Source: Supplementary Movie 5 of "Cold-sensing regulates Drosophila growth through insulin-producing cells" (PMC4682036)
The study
The authors raise Drosophila larvae at different temperatures, measure growth, and test what the insulin-producing cells (IPCs) of the brain and a set of neurons in the larval head, labelled by the driver line 11216-Gal4, do in it.

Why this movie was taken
It tests for a functional link between the two cell groups. The 11216-Gal4 neurons express Chrimson, a channel that excites neurons under red light (620 nm). The IPCs express the calcium sensor GCaMP6.0 through dilp2-LexA (brighter when calcium rises); only this signal is imaged, shown in grey. The larva has its posterior half removed and lies under a coverslip in saline, seen with a 20x objective on a fluorescence microscope. Single panel; the paper describes two groups of IPCs, one on each side of the brain. Red light is given for 50 s, marked by the words "red light". The methods give 2.56 frames per second for acquisition; no clock or scale bar is seen in the first and last frames.

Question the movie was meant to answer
Does the calcium signal in the IPCs change in relation to the red light, and if so when and in which group?

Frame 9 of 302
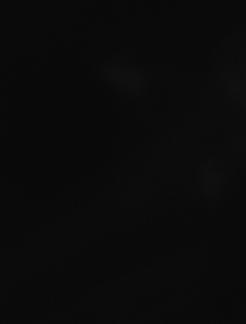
The insulin-producing cells (IPCs) cannot yet be judged, because the field has been dark until now and is only beginning to be lit. Two compact, faint patches stand apart and are probably the two IPC groups, one per brain hemisphere; individual cell bodies cannot be told apart. A third glow, cut off by the field's edge, could be IPC processes or tissue autofluorescence, and the dim bands between are probably background tissue. All of them emerge from the dark together, so their dimness says nothing about calcium.

In Drosophila larvae, IPCs are neurosecretory neurons that make insulin-like peptides such as Dilp2 and send axons out of the brain to release them into the hemolymph, where they promote growth. When an IPC depolarises, voltage-gated channels admit calcium, which triggers fusion of peptide vesicles, so calcium is a proxy for activity and probable secretion, not a measure of insulin released.

The experiment asks whether the 11216-Gal4 neurons of the head can drive these cells. Red light will open Chrimson only in those neurons, which are not imaged, so a calcium rise in the IPCs would imply a signal passed to them, directly or through intermediates. No "red light" label is present yet.

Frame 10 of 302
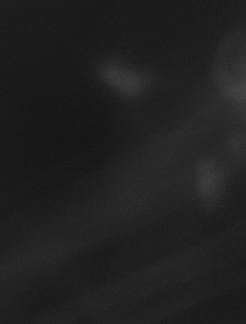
The IPCs show no calcium response that can be separated from a change in the imaging here. Both presumed IPC groups brighten within one frame, but so do the glow at the field's edge and the dim tissue between them, which probably carries little or no GCaMP6.0. Calcium entering IPCs would raise the signal in those cells and their processes, not across the whole field in a single step, so excitation light or exposure coming fully on, or a video fade-in, is far more likely. A small calcium change hidden under this step cannot be excluded.

No "red light" label is present, so there is no sign that the 11216-Gal4 neurons have been driven yet. This brighter level, if it holds, is the first usable unstimulated baseline: both groups glow modestly and diffusely, and neither stands out as selectively active.

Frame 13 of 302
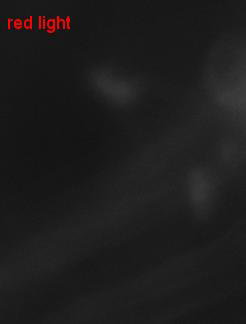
The 11216-Gal4 neurons are now probably being excited, since the "red light" label appears and Chrimson opens within milliseconds of illumination, but the IPCs show no calcium response yet. Both presumed groups keep the modest glow they had before the label, and their slight dimming is shared by the surrounding tissue, so it is not a calcium fall. One frame is too early to judge the link: the head neurons must fire, signal to the IPCs directly or through intermediates, and let calcium build up before GCaMP6.0 brightens.

The whole tissue, both groups and the edge glow together, slides steadily in one direction. This began before the label, so it is not a light response; body-wall or gut contraction, or settling of the cut larva, could cause it.

The red light does not visibly brighten the background, so a later rise confined to the IPCs would be hard to blame on light leak. The brighter level has roughly held, supporting its use as baseline.

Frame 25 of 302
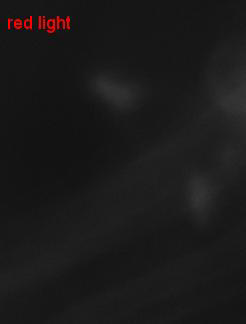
The IPCs still show no calcium rise, although the red light has stayed on. Both presumed groups keep their shape and roughly the same modest glow, with neither pulling ahead of the other. The surrounding tissue and edge glow fade slightly, probably from bleaching or a small focus shift, so a marginally clearer group against this background is not evidence of activity.

If every acquired frame is shown, about 5 s have passed since the label appeared. GCaMP6 sensors generally report strong firing within about a second, so a fast, strong excitatory drive onto the IPCs should have been visible by now. Its absence leaves a slow route, such as a peptide signal or a chain of intermediates needing time to build up, a response too weak to see through this blurred tissue, or no excitatory link at all.

The slide of the tissue has slowed and now jitters back and forth; weak muscle contraction or settling could explain it.

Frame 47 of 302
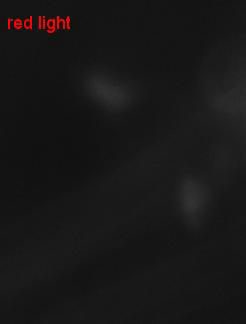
The IPCs still show no clear calcium rise, about 13 s after the label appeared if every acquired frame is shown. Both presumed groups stay close to their earlier glow throughout, and neither flashes or pulls ahead of the other. A fast excitatory input strong enough to drive them now looks less likely, while a slow or weak route, or no excitatory link, remains possible. With most of the 50 s pulse still to come, delayed recruitment can still be tested.

The glow at the field's edge and the tissue between the groups keep fading while the groups hold, probably through bleaching or loss of focus. A small calcium rise could be offsetting the same loss in the IPCs, but the frames cannot show this. The edge glow's separate behaviour makes it more likely to be other tissue than IPC processes. The brain drifts slightly, with both groups moving together, which suggests passive settling or weak muscle contraction.

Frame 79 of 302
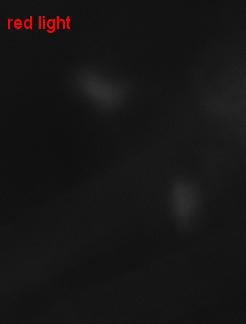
The IPCs keep an unchanged average calcium level about 26 s after the label appeared, roughly halfway through the pulse, if every acquired frame is shown. Neither presumed group brightens, flashes or ramps up, and the two stay matched. This further weakens the case for fast, strong excitation by the 11216-Gal4 neurons. A slow peptide or multi-step route that must build up before the IPCs fire is still possible, as is no excitatory link. Inhibition is also untested: if the cells are already quiet they have little calcium to lose, so silencing them might barely dim GCaMP6.0 but could show as a rebound when the light ends.

The surrounding tissue and edge glow fade further while both groups hold, so the groups' clearer outline reflects lost background rather than recruitment. Both groups drift together, which fits passive movement of the brain.

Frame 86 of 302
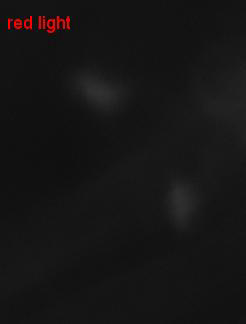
The IPCs still show no calcium response about 29 s after the label appeared, if every acquired frame is shown. Over these roughly 3 s, both presumed groups hold the same modest glow, with no brief flash or gradual climb. The slight shift is shared by both groups, so it reflects movement of the brain rather than a change in either group's activity.

The continued flat signal adds little beyond extending the delay that any slow route from the 11216-Gal4 neurons would need, and about 20 s of the pulse remain to test it.

An unchanging glow shows that average calcium is steady, but cannot separate silence from low, regular firing that this blurred group signal would smooth out.

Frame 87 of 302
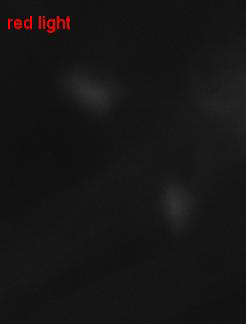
The IPCs stay at the same calcium level, but the brain is carried abruptly sideways. Both presumed groups jump in nearly the same direction within one frame, about 0.4 s if every acquired frame is shown, and keep their modest glow and approximate shape. Calcium entry would brighten the cells without displacing them, so this is movement and not a response in either group.

A step this sudden fits a twitch of body-wall, mouthpart or gut muscle pulling on the brain better than the passive settling favoured in earlier notes, unless frames were dropped here. The cut larva probably still has working motor circuits. The 11216-Gal4 neurons could be promoting movement, but the tissue also moved before the light, and one jerk about 29 s into the pulse cannot show a link.

The unchanged glow through the jump suggests the groups stayed at a similar focal depth, so a later brightening without movement would be easier to credit to calcium.

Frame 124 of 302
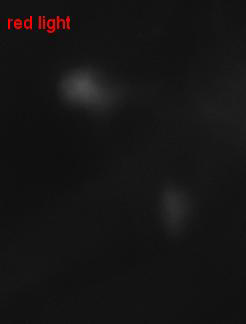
The IPCs of one group now show a strong calcium rise while the light is still on, and the other group does not. If every acquired frame is shown, the rise starts about 35 s after the label appeared, reaches about a third above the earlier level by 39 s, pauses for some 2 s, then climbs steeply to nearly twice that level by 43 s. This group, nearer the label, brightens mainly at the end farther from the other group. Its inner end gains little and stays in place, so probably only some of its IPCs are strongly recruited. The two steps may be different cells joining, or the same cells firing harder.

The other group stays within a few percent of its baseline and the background does not brighten, which argues against light leak or a field-wide change. The brain had sprung back within about 2 s of its jerk, as after a muscle twitch, and the rise began about 4 s after that, so movement is a poor explanation, though a local tilt into focus remains possible.

The long delay fits a slow route from the 11216-Gal4 neurons, such as peptide signalling or a multi-step circuit bringing cells to threshold. Spontaneous IPC activity could look the same, and one one-sided rise cannot exclude it. The two groups are no longer matched, perhaps because their inputs or excitability differ.

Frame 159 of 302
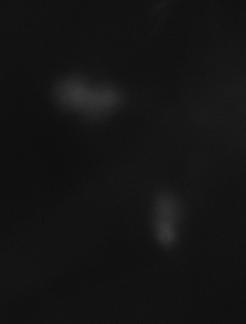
IPC activity spreads from one part of the first group to the rest around light-off, then appears in the second group. In the first group, the outer end stays bright until about light-off, then fades gradually over several seconds. Its inner end begins to brighten only in the last second or so of the pulse, gains most of its signal within about 2 s after light-off, and stays raised, so the two ends now nearly match. The second group starts to rise about 3 to 4 s after the label has gone, mainly at the end farther from the first group, and peaks near 40% above its baseline at about 7 s. The label lasts 49 s at 2.56 frames per second, close to the stated 50 s, which supports the timing used so far.

This staggered order probably reflects different IPCs reaching firing threshold at different times. A slow peptide or circuit signal outlasting the light could explain the late rise, as could rebound from inhibition or spontaneous activity. The opposite changes within the first group argue against uniform focus loss, though local tilt remains possible, since both groups drift slightly.

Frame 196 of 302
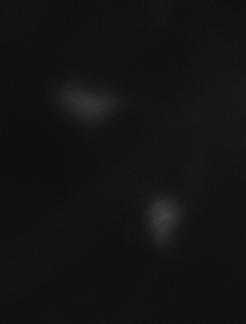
Calcium activity passes to different IPCs within each group well after the light has ended. In the second group, the outer end that rose first falls back by about 14 s after light-off. The inner end, nearer the first group, then brightens steeply from about 16 s, lifts the group to nearly 1.9 times its baseline at about 19 s, and has begun to ease. In the first group the outer end keeps fading, but the middle brightens again from about 11 s to a peak near 16 s. This renewed rise briefly holds the group's total at about one and a half times baseline before the whole group dims.

Both groups therefore show the same rough order, outer cells before more inner ones, with the second group lagging. This suggests that subsets of IPCs fire in separate bouts rather than as one synchronised group. Chrimson closes within a fraction of a second, so bouts this late need a lasting peptide or circuit effect, or are spontaneous. The second group's inner end also looks broader and sharper, so a local focus shift may add to its rise, though the background does not brighten.

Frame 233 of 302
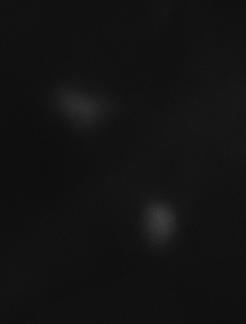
The IPCs of the second group enter another calcium bout while those of the first group return to their pre-light level. The second group dims until about 30 s after light-off, still about a fifth above baseline, then brightens again over 2 to 5 s to about 1.6 times baseline and stays raised to about 37 s. This time the glow is rounder and centred on the middle of the group rather than its inner end, so a partly different set of IPCs is probably active. A small back-and-forth movement shared by both groups comes just before this rise, so a focus shift could contribute. The first group fades throughout, most clearly at its inner end, reaches its earlier level by about 33 to 36 s and does not join in.

The unchanged background and opposite trends argue against a field-wide change. A repeated bout this late suggests a lasting excitable state, perhaps peptide-driven, or spontaneous bursting; the very short pre-light baseline cannot separate these. The renewed rise makes the outer-before-inner order described earlier look less like a fixed sequence, and the two groups appear only loosely coupled.

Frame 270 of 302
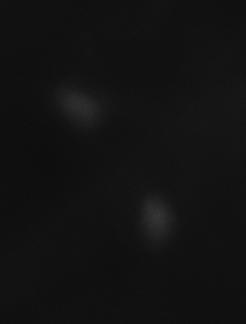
The IPCs of the second group come out of their late calcium bout, and the two groups return to nearly matched glow. The second group's signal declines steadily from about 37 s after light-off to within about a tenth of its baseline at 50 s. At about 51 to 52 s it turns up again, to roughly a fifth above baseline, so a small further bout is probably beginning. GCaMP6 sensors generally report a sudden stop in firing within a second or two, so the slow decline before it probably means that firing tapers off, or that different IPCs stop at different times.

The first group shows no new rise and its earlier fading has levelled off close to its pre-light signal, suggesting that its average calcium is now fairly steady. The steady background and small shared shifts of both groups argue against a field-wide lighting change, though slight defocus could add to the dimming. This waning fits an after-effect of the 11216-Gal4 drive running down, but spontaneous bouts would end in the same way.

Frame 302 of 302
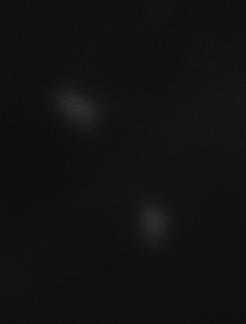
The second group's IPCs finish one last small bout and both groups settle by the end, about 52 to 64 s after light-off if every acquired frame is shown. The second group stays about a fifth above baseline until about 54 s, then falls back to baseline by 59 s. The first group rises by about a tenth at 55 to 58 s and falls again. Both groups shift back and forth together at that time, so this small rise may be a focus change rather than calcium. Neither group starts another large bout. Average calcium has settled, though low, regular firing could continue unseen.

Over the whole movie, IPC calcium did change in relation to the light, but late: one group began to rise about 35 s into the pulse, the other a few seconds after it ended, and bouts continued for about 50 s. In the study's companion larva without Chrimson in the 11216-Gal4 neurons, the IPCs show no such rises under the same labelled light. This order and contrast fit a slow, outlasting excitatory influence from the 11216-Gal4 neurons, perhaps peptidergic or through intermediate neurons, rather than a fast synapse. One larva, one pulse and a very short baseline cannot exclude spontaneous bursting or rebound; repeated pulses in many larvae would test this.

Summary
The IPCs are neurosecretory brain cells. When they fire, calcium enters and triggers release of insulin-like peptides that promote growth. GCaMP6.0 therefore reports their activity, but not the insulin released. Red light opens Chrimson in the unseen 11216-Gal4 neurons, so an IPC response would have to come through a signal from those neurons.

Times assume every acquired frame is shown. For about 35 s after the label appeared, both presumed IPC groups kept a modest glow, even when the brain jerked sideways at about 29 s. The first group then rose in two steps to nearly twice its earlier level by 43 s, mainly at its outer end; its inner end followed around light-off and its middle brightened again at about 11 to 16 s after it. The second group rose about 3 to 4 s after light-off. Its inner end peaked at about 19 s, at nearly 1.9 times baseline for the group. Its middle brightened again from about 30 s while the first group returned to its earlier level, and a last small rise came at about 51 s. Both were near baseline by about 60 s. This suggests slow, staggered recruitment of IPC subsets, perhaps through peptides or intermediate neurons.

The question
Yes for timing, with the cause less certain. IPC calcium changed during and after the red light, but late. Frames 25 and 87 show both groups near baseline well into the pulse. By frame 124, still under light, the first group had nearly doubled; by frame 159, after light-off, the second had also risen. Frame 196 shows raised signal in both, 233 another bout in the second group only, and 302 the return to baseline.

In the study's companion movie of a larva without Chrimson in the 11216-Gal4 neurons (Movie 6), with the label shown for the same 49 s, neither IPC group rises more than a few percent, so light alone did not produce such bouts there. The order fits slow excitation by the 11216-Gal4 neurons and argues against a fast, strong synapse. The cells are blurred together, the lit baseline before the label lasts only about 1 s, and this is one larva and one pulse beside one control, so spontaneous bursting, post-inhibitory rebound or local focus shifts remain possible.

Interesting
IPC subsets within a group appear active at different times, most clearly in the second group after light-off. In adult flies, IPCs differ in receptor expression, and the same input can excite some and inhibit others (PMC11893105); similar differences in larvae could allow graded insulin release. Confidence is moderate, because tilt could mimic this. Single-cell confocal imaging with a calcium-insensitive reference fluorophore would test it.

The two groups lag and later diverge, so each hemisphere may receive its own drive. In the study's cooling movie (Movie 1), one group also responds far more strongly than the other, so unequal responses are not peculiar to this stimulus. I am moderately sure of the divergence, but not of its cause. Repeated pulses in many larvae would show whether one side leads consistently, and stimulating 11216-Gal4 neurons on one side would test laterality.

Bouts outlast the light by about 50 s, perhaps through peptide signalling. Confidence is low: they may be spontaneous. GCaMP excitation light, which came on about 1 s before the label and presumably stayed on throughout, may also weakly open Chrimson, so neither the baseline nor the period after the pulse may be free of stimulation, and the control without Chrimson cannot rule this out. Imaging Chrimson larvae without the red pulse, weaker excitation light, longer baselines, and blocking peptide or synaptic release from these neurons would separate these possibilities.

